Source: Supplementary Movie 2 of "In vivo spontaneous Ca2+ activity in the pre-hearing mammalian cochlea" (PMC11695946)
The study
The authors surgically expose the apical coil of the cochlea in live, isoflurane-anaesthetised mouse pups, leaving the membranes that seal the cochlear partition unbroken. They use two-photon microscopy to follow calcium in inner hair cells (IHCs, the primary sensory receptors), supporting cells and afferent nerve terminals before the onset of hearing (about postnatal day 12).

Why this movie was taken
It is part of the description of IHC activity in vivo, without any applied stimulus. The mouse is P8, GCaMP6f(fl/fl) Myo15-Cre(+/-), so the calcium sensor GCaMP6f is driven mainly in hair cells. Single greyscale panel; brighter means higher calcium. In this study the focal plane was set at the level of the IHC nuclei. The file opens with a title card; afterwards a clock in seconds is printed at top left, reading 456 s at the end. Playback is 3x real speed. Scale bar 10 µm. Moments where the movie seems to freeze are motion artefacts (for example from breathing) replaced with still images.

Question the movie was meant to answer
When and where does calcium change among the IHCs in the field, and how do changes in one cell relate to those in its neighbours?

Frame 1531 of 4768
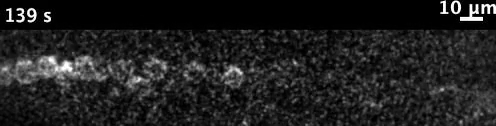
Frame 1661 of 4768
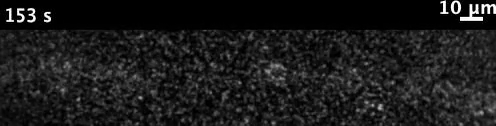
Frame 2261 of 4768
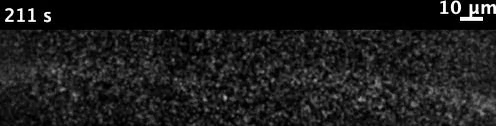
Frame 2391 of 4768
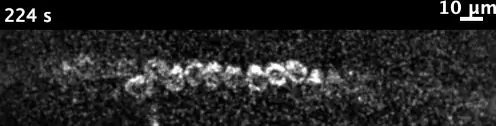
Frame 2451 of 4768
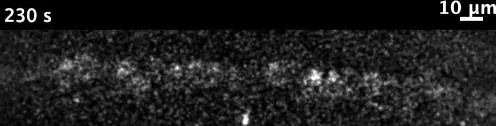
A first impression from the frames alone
Burst onsets can light every second inner hair cell, with the cell between left dark. Seen: at 139 s the outer part of the third burst consists of bright cells about 17 µm apart, roughly two cell widths, with weak or dark positions between them. Those positions hold clear cells at 224 s. At 363 s the two leading cells are again two positions apart around a dark cell that fills within about 1 s. The notes treat the gaps as random excitability. Known: hair cell nuclei are often staggered along the row, and coupling between some neighbouring inner hair cells has been reported. Inference: alternation could mean two interleaved classes that differ in threshold, position relative to the supporting-cell source, or coupling. Simple coupling of nearest neighbours would favour adjacent cells instead.

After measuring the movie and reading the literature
Alternating hair cells: two snapshots, no general pattern
Two moments in this movie do show bright hair cells with a dark one between them, but in 7 of 9 bursts neighbouring cells started at least as alike as cells two apart, and two of the dark cells led a later burst, so two alternating classes of cell are not supported.

Before hearing begins, inner hair cells fire in bursts that sweep along the row. The first reader saw two onsets in which bright cells alternated with dark ones and proposed two interleaved classes.

The snapshots are real, in 2 of 9 bursts. With each cell scaled to its own maximum, cells 8 to 13 at 139 s read 0.63, 0.21, 0.48, 0.10, 1.08 and 0.14. At 363 s cells 15 and 17 light one frame before cell 16. No freeze or image shift explains this. But the outermost bright cell at 139 s had been firing alone for over ten seconds, the rest of that burst is contiguous, and the 363 s case is three cells in one frame.

The proposed check compares onset times of nearest and second neighbours. If cells alternate, second neighbours should be more alike. They are less alike in 7 of 9 bursts (6 to 8 depending on the rise fraction used). The mean differences are 0.42, 0.48 and 0.60 s for distances one, two and three, with no evidence for alternation (p 0.80-0.97). The margin between the first two is small, and its bootstrap interval reaches zero at the lower fractions. Odd and even cells do not differ consistently (p 0.38-0.61), and a test that allows the pattern to flip between bursts is also negative (P 0.17-0.28). Movie 1, with three events in a younger mouse, shows no alternation.

Some results point the other way. The 139 s burst itself favours alternation at low rise fractions, and its outer stretch is the strongest alternating window of 33 examined. Chance still produces as long a zigzag in a quarter or more of simulations. The 37 s burst also leans slightly that way.

The dark cells are not a fixed class. Cells 9 and 11, dark at 139 s, are the strongest of their group at the start of the 224 s burst; cell 16 is among the first at 268 s; cell 13 is fully active at 10 s. Several of these cells are cut by the focal plane through a cap, but that does not explain the gaps after scaling (cap effect 0.18 s, p 0.27).

The source paper already reports that in about 62% of coordinated events one to four cells are weak or skipped (Supplementary Fig. 4), and an explant study shows neighbours joining more than a second late. Uneven recruitment accounts for both snapshots. Why a particular cell is late was not tested here. Decoded frames 0.78 s apart, nine bursts and one mouse leave room for a brief, local alternation, but nothing here requires it.

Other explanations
1. Two fixed interleaved classes or thresholds. For: 2 of 9 bursts. Against: cells 9 and 11 lead their group at 224 s; no fixed parity (p 0.38-0.61). Injected fixed delay detected at 0.2 s or more by the phase-free test (single draws, P 0.04 and below), but only from 0.6 s by the neighbour test. Both add delay to measured onsets and do not model 0.78 s sampling. About 2%.

2. Alternation that flips phase between bursts. For: at 224 s cells 9 and 11 are brighter than 8, 10, 12, the reverse of 139 s. Against: onsets at 224 s show no alternation there (residuals of cells 9-11: -0.13, 0.01, -0.08 s), and the phase-free test is negative. About 4%.

3. Focal plane. For: cells 9, 11, 13, 16 show a cap rather than a full ring. Against: gaps survive normalisation and the same cells are bright at other times; cap-type cells are 0.18 s later than others, p 0.27. About 3% as main cause; may add to the impression by eye.

4. Coupling of second neighbours. Against: nearest neighbours are the most alike; known coupling is between adjacent cells and only 2% at P14-18 (PMC7316811). Coupling was not measured here. Under 1%.

5. Freeze or motion artefact. Frames around 1529 and 3809 change normally; drift of 10-frame averages at most 0.7 px. Under 1%.

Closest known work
Nearest: PMC11695946 (source, opened): skipped or reduced hair cells in coordinated events. Same phenomenon as the gaps; differs in that cells 9, 11 and 16 here are late rather than skipped, and onset order is not tested there.
PMC6077211 (opened by keyword): ex vivo P5, a wave synchronised cells 1-5 while cells 6 and 7 followed more than 1 s later; same cell-to-cell delay, not alternating.
PMC6262317 (opened by keyword): adjacent cells most synchronous, falling with distance, ex vivo; same trend.
PMC7316811 (opened by keyword): coupling of adjacent hair cells, mainly after hearing onset.
PMC13237392 (opened by keyword): review; calls the long-range spread mechanism unknown.
Left as new: only the negative test of alternation, in one mouse (plus 3 events in a second).

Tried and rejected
First onset routine walked back into the preceding burst at 323 s and gave false 40-50 s onsets; discarded. A check started the 364 s window too late and missed cell 15 leading; corrected in checks, with which the conclusions agree. The 323 s re-ignition was left out. Undecoded frames could not be retrieved. Burst-to-burst correlation of cell residuals is mixed (+0.85 to -0.92, 5-7 cells): 270, 304 and 316 s agree at 0.70-0.79, a hint that some right-hand cells keep their relative timing, too small a sample to claim.

